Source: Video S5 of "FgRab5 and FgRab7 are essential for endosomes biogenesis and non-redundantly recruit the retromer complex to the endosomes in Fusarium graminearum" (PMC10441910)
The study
The authors ask how the retromer, a protein complex that sorts cargo from endosomes back to the trans-Golgi network, relates to the Rab GTPases of this wheat-infecting fungus. They film GFP-tagged retromer subunits in living hyphae of the wild type and of Rab gene deletion mutants.

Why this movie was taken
It shows FgVps35-GFP, a subunit of the retromer's cargo-selective core. The caption names no mutant; from the file order (the next three movies are Rab deletion mutants), this should be the wild-type strain PH-1, used as the reference. Green is FgVps35-GFP, the only channel shown. There is one panel, a growing hypha, imaged by laser confocal microscopy, by default in a single focal plane. The printed clock runs from 0 to 57.8 s over 58 frames, about 1 s apart. Scale bar 10 µm.

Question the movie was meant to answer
How is FgVps35-GFP distributed inside the hypha, and does that distribution change or move over about one minute?

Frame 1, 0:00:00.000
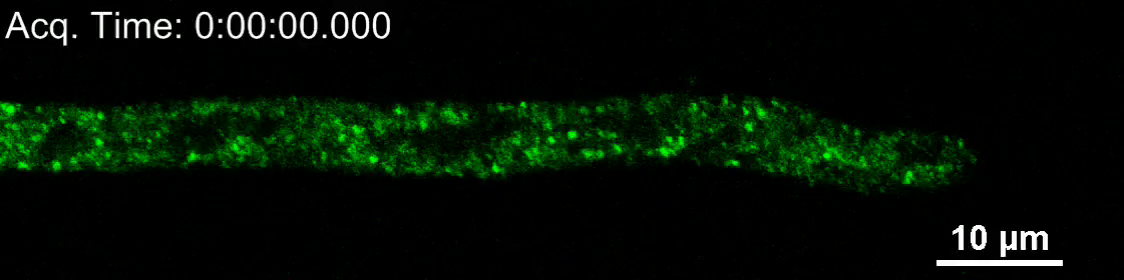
The hypha holds its retromer in two pools: FgVps35-GFP sits on discrete bodies, probably endosomes, and also fills the cytoplasm as a dimmer, grainy haze that is probably free subunit plus carriers too small or out of focus to resolve. In yeast and animal cells, Vps35 joins Vps26 and Vps29 to select cargo, such as vacuolar sorting receptors, on endosomes. Sorting nexins help shape tubules that return this cargo to the trans-Golgi network and spare it from degradation in the vacuole. Rab7 recruits the core to the membrane in those systems, which is why the authors compare Rab mutants with this presumed wild type. In filamentous fungi, motors carry many early endosomes along microtubules over long distances, so the movie can test whether retromer bodies travel too.

At time zero the bright bodies, mostly well under 1 µm across, are scattered along the whole visible length of the roughly 6 µm wide hypha, both near the cell edge and deeper inside. They reach close to the tapered tip without forming an apical cap. Rounded regions a few micrometres wide exclude the protein, probably nuclei or vacuoles, though no marker distinguishes them. One frame cannot show which bodies move.

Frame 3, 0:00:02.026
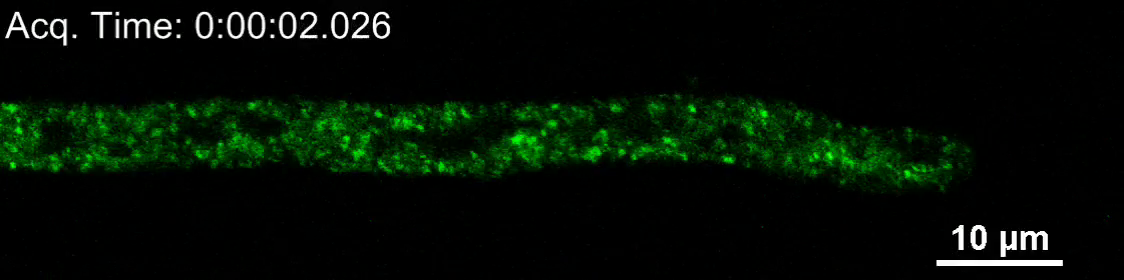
The retromer bodies rearrange within one to two seconds, while the larger compartments around them stay almost in place. Several rounded regions that exclude FgVps35-GFP, including one just behind the tip and one far back in the hypha, persist. Bulk cytoplasmic flow is therefore unlikely to explain the reshuffling. A pair of bright bodies near the cell edge behind the tip holds position for about a second, then is no longer recognisable. Midway along the visible hypha, a bright body at one second gives way to a patch about 2 µm across, which could be endosomes crowding together or overlapping rather than fusing.

Such quick changes fit motor-driven transport: in other filamentous fungi, early endosomes travel at around 2 µm/s. At that speed a body would pass its neighbours between frames, so I cannot assign paths or direction here. Bodies slipping in and out of the focal plane probably add to the turnover. The tip shows no clear extension, as expected over two seconds.

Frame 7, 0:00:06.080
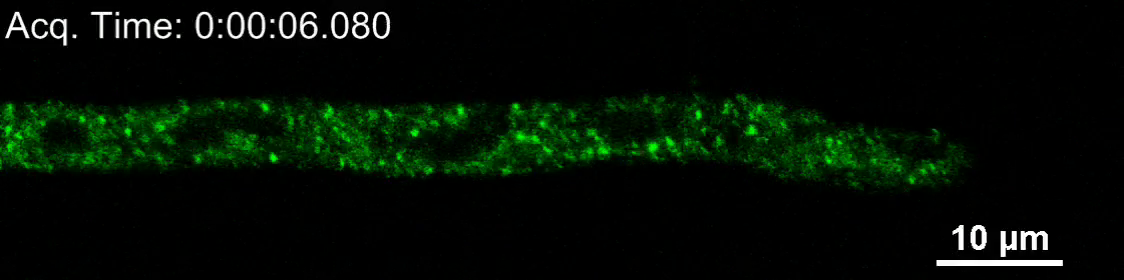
The retromer bodies do not all move alike: some linger while their surroundings change within a second. About midway along the visible hypha, what appears to be one FgVps35-GFP body stays recognisable from 2 to 6 s, drifting only about 0.7 µm away from the tip. That is far slower than the roughly 2 µm/s runs of early endosomes in other fungi, so this body may be tethered, between runs or jostling in the cytoplasm.

The nearby 2 µm patch loosens into separate spots and haze by 3 to 4 s, favouring temporary crowding over a stable fused endosome. A body about 1.3 µm wide stands out near the cell edge at 4 s, then gives way to smaller spots by 5 s. Dispersal, focal drift or fission could each explain this.

Despite this turnover, FgVps35 stays scattered along the hypha without a lasting build-up, the larger excluding compartments remain, and the tip does not measurably advance.

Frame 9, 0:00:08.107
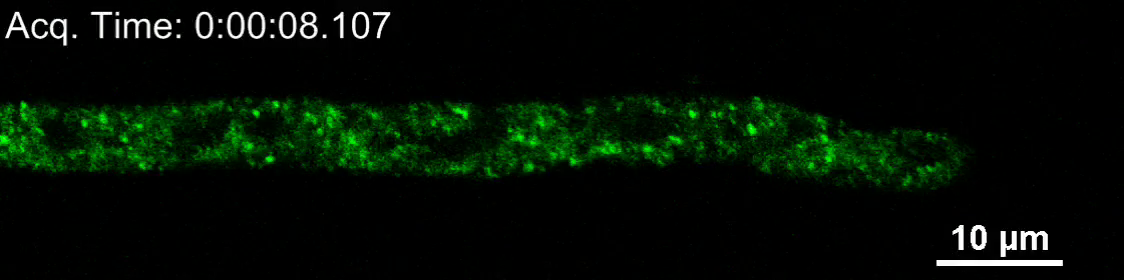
Some retromer bodies now look parked while others move, so the reshuffling is selective. Behind the tapering tip, one bright FgVps35-GFP body stays within about 0.2 µm of its place for all three seconds, and a neighbour moves less than 0.5 µm, which suits tethered or paused endosomes.

Further back, a single body appears to step about 0.7 µm away from the tip each second while dimming. This is faster than the earlier drift but still below typical endosome runs. Slow or interrupted transport would explain it, though its identity between frames is tentative.

Retromer bodies also keep lining one flank beside a large excluding compartment, forming a nearly continuous row about 7 to 8 µm long by 8 s. The compartment probably confines them to a thin strip of cytoplasm, so this need not mean cortical docking.

Far back, two dark areas, present since the start, seem to join along one side at 6 s and are again split by a wedge of retromer-bearing cytoplasm at 8 s. They are probably separate nuclei or vacuoles with mobile cytoplasm, or a slightly shifting focal level, between them. The near-tip compartment becomes rounder, which reshaping or slight focal drift could cause.

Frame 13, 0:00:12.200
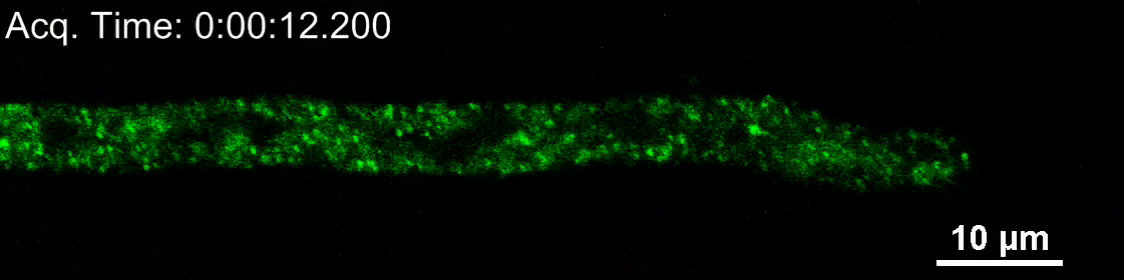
Some retromer bodies stay parked while the cytoplasm around them reorganises. The bright FgVps35-GFP body behind the tapering tip, probably the one noted earlier, stays within about 0.3 µm over these four seconds, making its stay roughly six seconds. Midway along, a body at the cell edge holds position, then drifts about 0.5 µm away from the tip. Tethering or paused transport could explain both. Deeper inside, a nearby patch lasts until about 10 s, then breaks into smaller spots by 11 s, which again suggests loose clustering, although focal drift is possible.

The 8 µm row along the flank also thins into separate spots by 12 s, weakening the idea of a stable lining. At the apex, a body appears at the very edge at 11 s and remains at 12 s, so retromer reaches the growth zone; its route is not visible.

The two dark areas far back remain separated by retromer-containing cytoplasm, favouring distinct compartments over momentary focal drift. The tip does not measurably extend.

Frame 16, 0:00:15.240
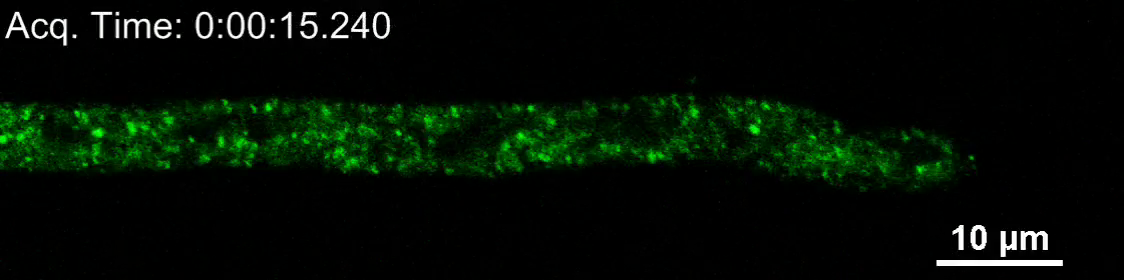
Two retromer bodies stay parked while many others are reshuffled, so local attachment or paused transport seems likelier than stillness of the whole cytoplasm. The FgVps35-GFP body behind the tapering tip remains within about 0.2 µm, extending its apparent stay to roughly nine seconds. Midway along, a small body beside the large excluding compartment also holds within about 0.3 µm through all four frames. It could be attached to that compartment's surface or simply caught next to it, as endosomes that contact vacuoles might be, but a membrane marker would be needed to tell. Nearby patches along the edge change shape each second, and none can be followed as a long run.

At the apex, the lone body shifts about 0.5 µm forward, mostly by 14 s. This could be local movement or the first slight tip extension; the dim cytoplasmic edge is too ragged to decide. Behind it, retromer outlines the near-tip compartment more clearly by 15 s, probably in the surrounding thin cytoplasm rather than on its membrane.

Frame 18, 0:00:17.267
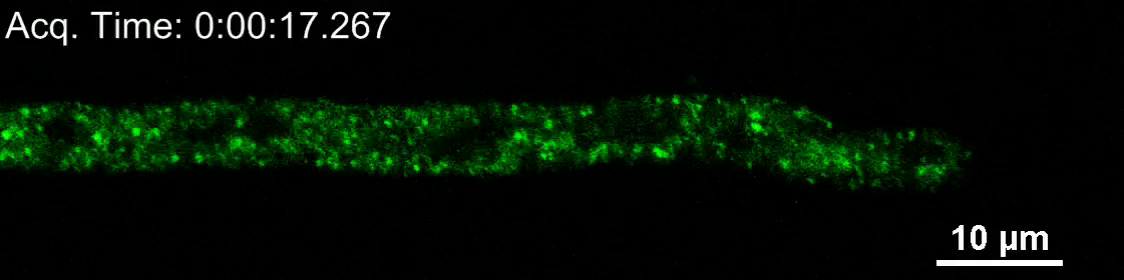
Retromer bodies stay parked at several sites along the hypha, while those between them keep reshuffling, so stationary endosomes are probably common rather than a special feature of the tip. The FgVps35-GFP body behind the tapering tip stays within about 0.2 µm, for an apparent stay of roughly eleven seconds. By 17 s a second bright spot lies about 1 µm from it, which could be a newcomer, a split or a body entering focus. One far back near an excluding compartment, and another at the cell edge beside a compartment behind the taper, also hold within about 0.5 µm.

At the shoulder of the taper, a thin thread of retromer, roughly 1.4 µm long and ending in a spot, runs along the edge at 17 s, where a compact body sat a second earlier. It could be a retromer-coated tubule or a body caught moving; one frame cannot tell.

Retromer likewise remains concentrated beside the near-tip compartment in all three frames, fitting a local endosome cluster or organelles confined by that compartment.

At the apex, the lone body is gone by 16 s and the cytoplasmic edge has not advanced, so its earlier forward shift was probably local movement, not tip extension.

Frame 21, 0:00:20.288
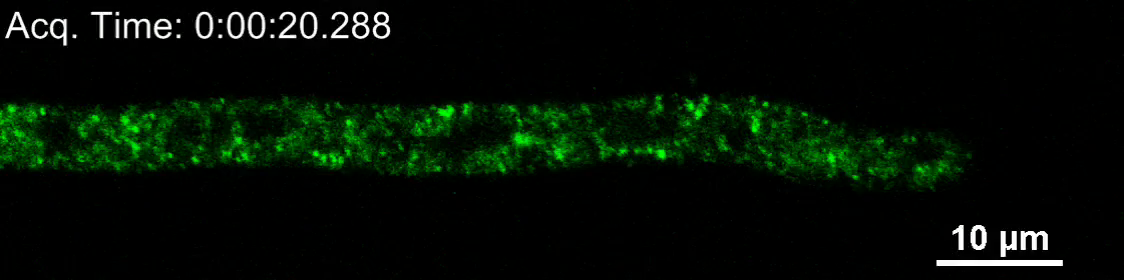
Many retromer bodies stay local, but one midway along the hypha may make a short directed run. This bright FgVps35-GFP body, near the cell edge beside an excluding compartment, shifts about 0.5 µm toward the tip between 18 and 19 s. A similarly bright, slightly elongated body then lies about 1.6 µm further tipward at 20 s. If it is the same organelle, its speed approaches that of microtubule motor-driven endosomes in other fungi. A pause followed by a run would be typical, but a one-second gap leaves replacement by a neighbour possible.

Nearby, two bodies at the opposite cell edge persist from 18 to 19 s and become a row of about four by 20 s. This fits endosomes gathering at a local site, although splitting or entry into focus could also add spots.

The body behind the taper and the edge body beside its compartment remain within about 0.3 µm, the former now parked for roughly fourteen seconds. The small body at the tipward border of the large midway compartment is also still in place, about eight seconds after it was first seen there, so long parking is not confined to the taper. The tip does not measurably extend.

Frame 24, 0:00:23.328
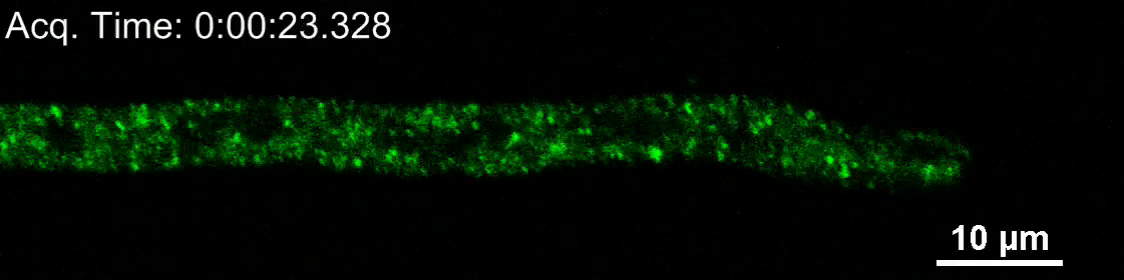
The retromer clusters are built and dismantled within seconds, while a few sites stay occupied. The row of about four FgVps35-GFP bodies at the cell edge crowds into a clump about 1 to 2 µm across at 21 to 22 s and is dispersed by 23 s. This favours transient endosome gathering over a lasting structure.

The suspected runner does not continue tipward: its site dims at 21 to 22 s, then holds a smaller spot at 23 s. This weakens the idea of a long directed run, since the organelle may have stopped, left or been replaced.

The edge body beside its compartment stays within about 0.4 µm and is brightest at 23 s. Behind the taper, a second body appears 1 to 2 µm tipward by 22 s, so I can no longer be sure the same organelle is parked there.

Far back, a bright body appears against the persistent excluding compartment only at 23 s, by arrival or by entering focus. Retromer stays concentrated beside the near-tip compartment, and the tip does not advance.

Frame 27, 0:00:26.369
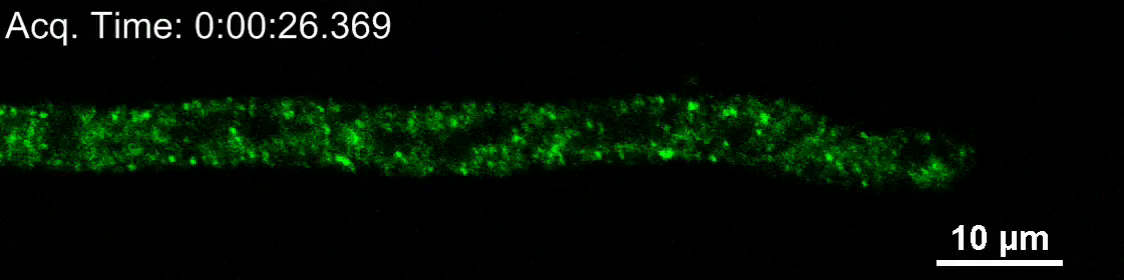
Occupied retromer sites turn over at different rates. Behind the taper, the bright FgVps35-GFP bodies regroup into a looser cluster at 24 s, dim at 25 s and leave mostly haze by 26 s, so the long-lived site is not a permanent anchor. Departure, dispersal or loss of focus could explain this. The edge body beside its compartment stays visible but appears to shift about 0.8 µm tipward, mostly between 24 and 25 s, when spots briefly line that flank. On the opposite edge, another body holds within about 0.3 µm.

Far back, an excluding compartment with retromer bodies around it at 24 s becomes a dark zone nearly spanning the hypha by 26 s. A vacuole could be reshaping, or a different level of it entering focus; endosomes beside it may be contacting it or merely confined.

Midway, a patch and an elongated edge body brighten at 26 s, while the near-tip accumulation persists. Any tip advance remains within the uncertainty of its ragged margin.

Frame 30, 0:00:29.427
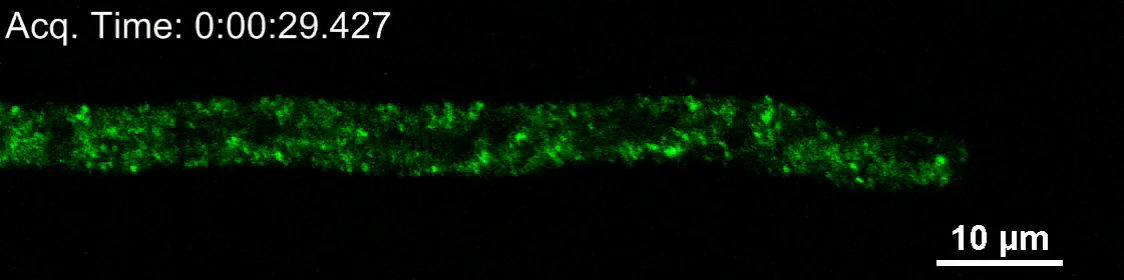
Retromer sites continue to form and empty at different rates, even between neighbouring stretches of cytoplasm. Midway along the hypha, the FgVps35-GFP patch breaks into spots and haze by 27 s. The elongated edge body beside it becomes compact in place, then by 28 s only smaller spots lie along that edge. Endosomes separating, one departing quickly or loss of focus could all explain this. By contrast, the small body at the border of the large midway compartment has held within about 0.4 µm since about 13 s, making it the longest-parked body so far; a tether to that compartment is a reasonable guess.

Closer to the tip, the edge body beside its compartment and another on the opposite edge each stay within about 0.6 µm, favouring tethering or long pauses. At the shoulder of the taper, a bright body gives way by 28 s to an elongated cluster across the hypha, possibly endosomes gathering beside the dark area there.

The near-tip accumulation resolves into brighter spots and its brightest part moves roughly 0.7 µm, passing from the compartment's flank toward its tipward face by 29 s, while the apex does not advance. The gathering is therefore moving within the tip, not being carried by growth. Far back, the dark zone looks rounder at 28 s and spans more of the width again at 29 s, so its apparent widening was fluctuation, not steady vacuole growth.

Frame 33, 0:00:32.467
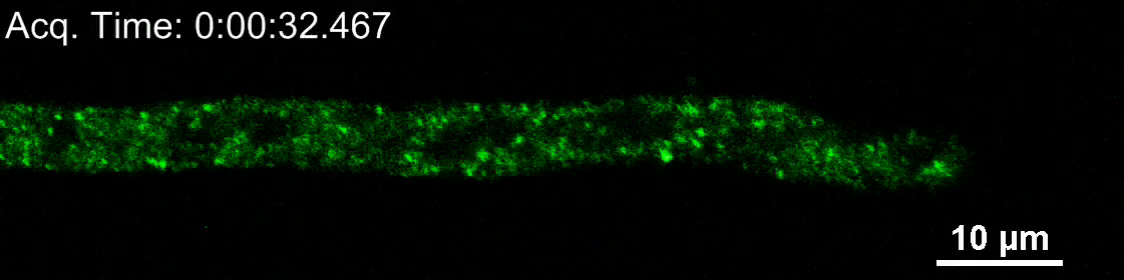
Retromer keeps its occupied sites for different lengths of time, which favours local holding and release over a fixed pattern. The bright FgVps35-GFP body at the edge, beside the compartment behind the taper, stays within about 0.4 µm, so that site remains occupied while its neighbours change. At the shoulder, the elongated cluster contracts into a brighter body at 30 s, loosens at 31 s and leaves mostly haze by 32 s; separation, departure or loss of focus could explain this.

The two spots near the apex are lost in an elongated patch by 30 s, which is compact again at 32 s without leaving its place. This suggests crowded endosomes jostling, with no evidence of fusion. The tip does not measurably advance.

Farther back, a retromer-rich bridge stays between two excluding compartments from 30 to 32 s while its outline shifts, as expected if endosomes move through cytoplasm confined between nuclei or vacuoles. Bright bodies along the adjacent edge change position by micrometres each second, which fast transport could explain, but turnover prevents reliable tracking.

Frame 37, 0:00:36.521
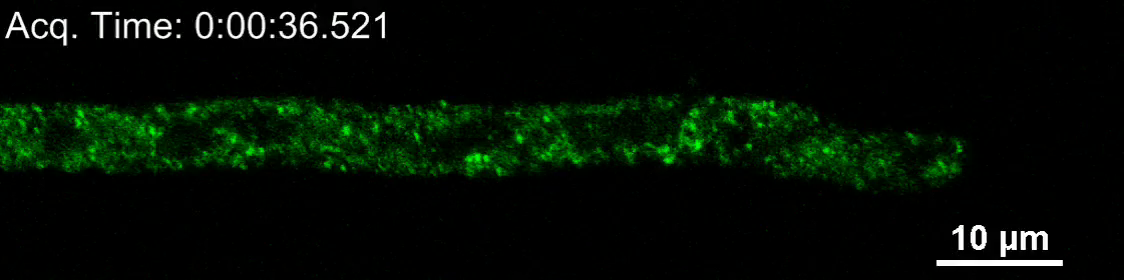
Retromer sites keep turning over at different rates, and the growth zone does too. The FgVps35-GFP patch near the apex is compact at 32 s but loosens from 33 to 34 s. By 36 s, spots sit at the apical edge and in the thin cytoplasm beside the near-tip compartment. The near-tip cluster is therefore a long-lived but loose gathering, probably of endosomes; the tip itself has not measurably advanced.

Behind the taper, the bright edge body holds until 33 s and then loses about half its contrast by 35 s, though a weaker spot still marks its place at 36 s. A neighbour about 2.5 µm tipward stays within about 0.3 µm from 33 to 35 s. Part of a cluster may have left the first site, or the body may have slipped from focus. Midway along, a 2 µm edge cluster persists beside an excluding compartment and resolves into adjacent spots at 36 s, as crowded, unfused endosomes would.

Far back, a four-micrometre row lasts only one frame at 33 s. On the opposite edge, one body may creep roughly 1 µm tipward by 36 s, too slow for a sustained motor run.

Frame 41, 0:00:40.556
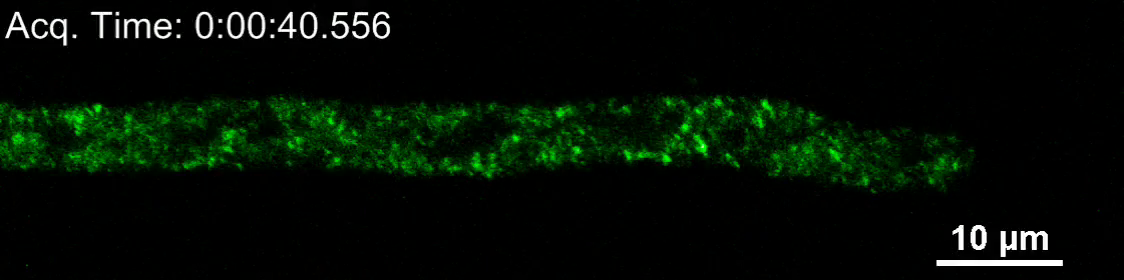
Retromer bodies keep gathering beside the excluding compartments, and one far back may make a short motor-driven run past such a compartment. One flank of the compartment holds FgVps35-GFP throughout, shifting only about 0.5 µm by 38 s and then becoming a cluster. An edge body at 38 s could be the one about 2.4 µm tipward at 39 s and another 1.6 µm on at 40 s. Two successive steps near the typical 2 µm/s fit microtubule transport, but neighbours could have swapped in. On the opposite flank, spots collect at 37 to 39 s and become mostly haze by 40 s.

Midway, the edge cluster tightens at 37 s, then loosens in place, again suggesting crowded endosomes. Behind the taper, a body holds within about 0.5 µm from 38 s. Nearby, a roughly 3.5 µm row lies beneath a compartment at 40 s; lined-up endosomes or a tubule could produce it.

The apical margin fluctuates back and forth, so growth remains unproven.

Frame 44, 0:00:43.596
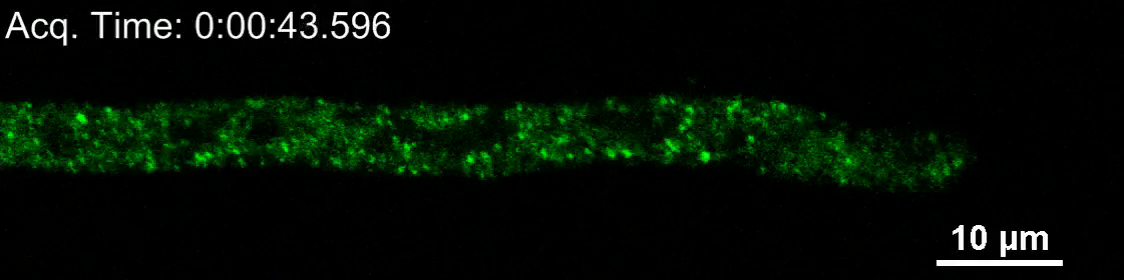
Retromer bodies separate out of clusters this time, supporting the view that many of these structures are crowded endosomes. The 3.5 µm row of FgVps35-GFP beneath the compartment behind the taper breaks into distinct spots by 41 s, and spots still line that edge at 43 s. That favours aligned endosomes over one continuous tubule, although a tubule could have fragmented.

Just tipward, a bright body moves about 0.6 µm toward the cell edge and about 0.5 µm tipward over three seconds. A bright body has occupied this place since about 33 s, so such slow movement suits a tethered or jostled organelle better than a motor run. Beside the large midway compartment, the body parked since about 13 s dims by 43 s after roughly thirty seconds within about 0.4 µm. This is the longest stay that can be followed, and it suggests firm attachment there.

Far back, a patch beside an excluding compartment stretches into an oblique band about 2 µm long at 41 s, then becomes a compact body that stays put from 42 to 43 s. Endosomes packing together, one leaving or a focal change could explain this; fusion is not shown.

The two dark areas further tipward remain separated by retromer-containing cytoplasm. The near-tip accumulation persists, and the apex does not measurably advance.

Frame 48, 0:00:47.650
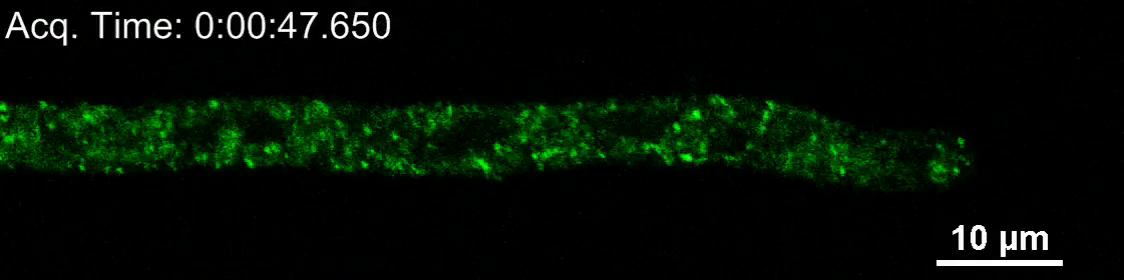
Retromer at one long-held site now seems to let go, while bodies beside the compartments rearrange in place. The bright FgVps35-GFP body behind the taper stays within about 0.4 µm until 46 s, so its earlier creep toward the edge has stopped and the site has been occupied for about thirteen seconds. By 47 s the brightest spot lies about 1.3 µm farther from the tip. A tethered endosome released onto a short backward run would explain this, but a neighbour brightening as the first one dims is equally possible.

Within the taper, a body at 44 s is followed at 45 s by an oblique streak about 2 µm long that ends in a bright spot at the cell edge. A retromer tubule, or an endosome caught in motion, could produce it. At the apex, a bright body appears at the very edge at 44 s and is gone a second later, so retromer again reaches the growth zone only briefly; its route is not visible.

Far back, retromer-containing cytoplasm still bridges the two dark areas and becomes a hazy column by 47 s, so the compartments remain separate. Bright bodies along the adjacent edge appear roughly 4 µm apart in successive seconds, too far for the usual endosome speed, so these are probably different organelles.

The near-tip accumulation resolves into distinct spots just ahead of its compartment, again suggesting loosely gathered endosomes. The tip does not measurably advance.

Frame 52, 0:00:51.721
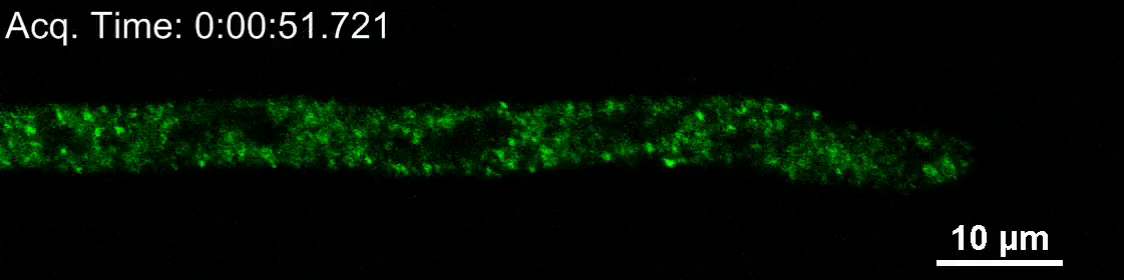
Retromer bodies keep gathering along the face of an excluding compartment far back, so this border looks like a repeatedly occupied site with changing occupants. At 48 s, several FgVps35-GFP spots line the rear face in a row about 3 µm long. An oblique band replaces the row at 49 s, then a body about 1 µm wide at 50 s, and a looser group at 51 s. Endosomes may be contacting a vacuole or nucleus, or simply be caught in the cytoplasm beside it. The bridge on the compartment's tipward side thins at 50 s but persists, again separating the two dark areas.

Behind the taper, the brightest edge spot lies farther back at 49 s, but a body already occupied that place at 48 s. This weakens the idea of a released endosome running backward and favours neighbours brightening in turn.

The spots at the apex blur into a patch by 50 s and partly resolve at 51 s, so the gathering persists. The tip does not measurably advance.

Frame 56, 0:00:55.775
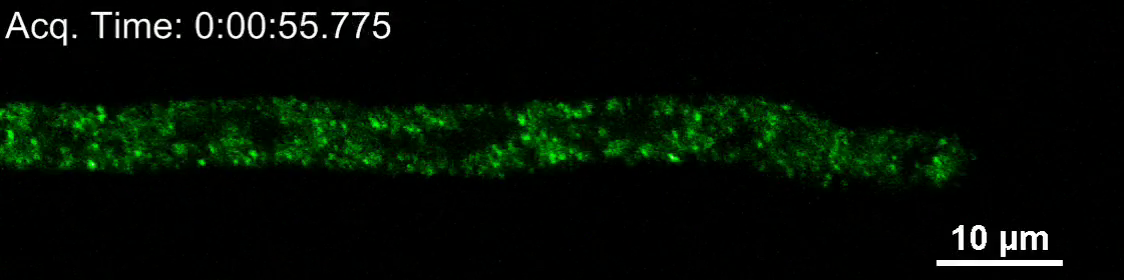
Retromer bodies far back show close-up that parking can be a property of single organelles, even in cytoplasm that is otherwise turning over. At the cell edge beside an excluding compartment, a small FgVps35-GFP body stays within about 0.2 µm in all five frames. Its larger neighbour holds within about 0.5 µm until 54 s; by 55 s a body lies directly beneath the small one, having closed in by about 0.7 µm or replaced it. On the opposite edge, a bright body occupies one place from 52 s, although its shape changes. Tethering to cortex or compartment, or pausing on a microtubule, would fit.

Behind the taper, the bright edge body also holds within about 0.4 µm, so that site is steadily occupied again. The near-tip gathering tightens into one bright body from 52 to 53 s and is looser by 55 s, again without leaving its place beside the compartment. The apical margin retreats slightly at 54 s and recovers, so it shows fluctuation rather than growth.

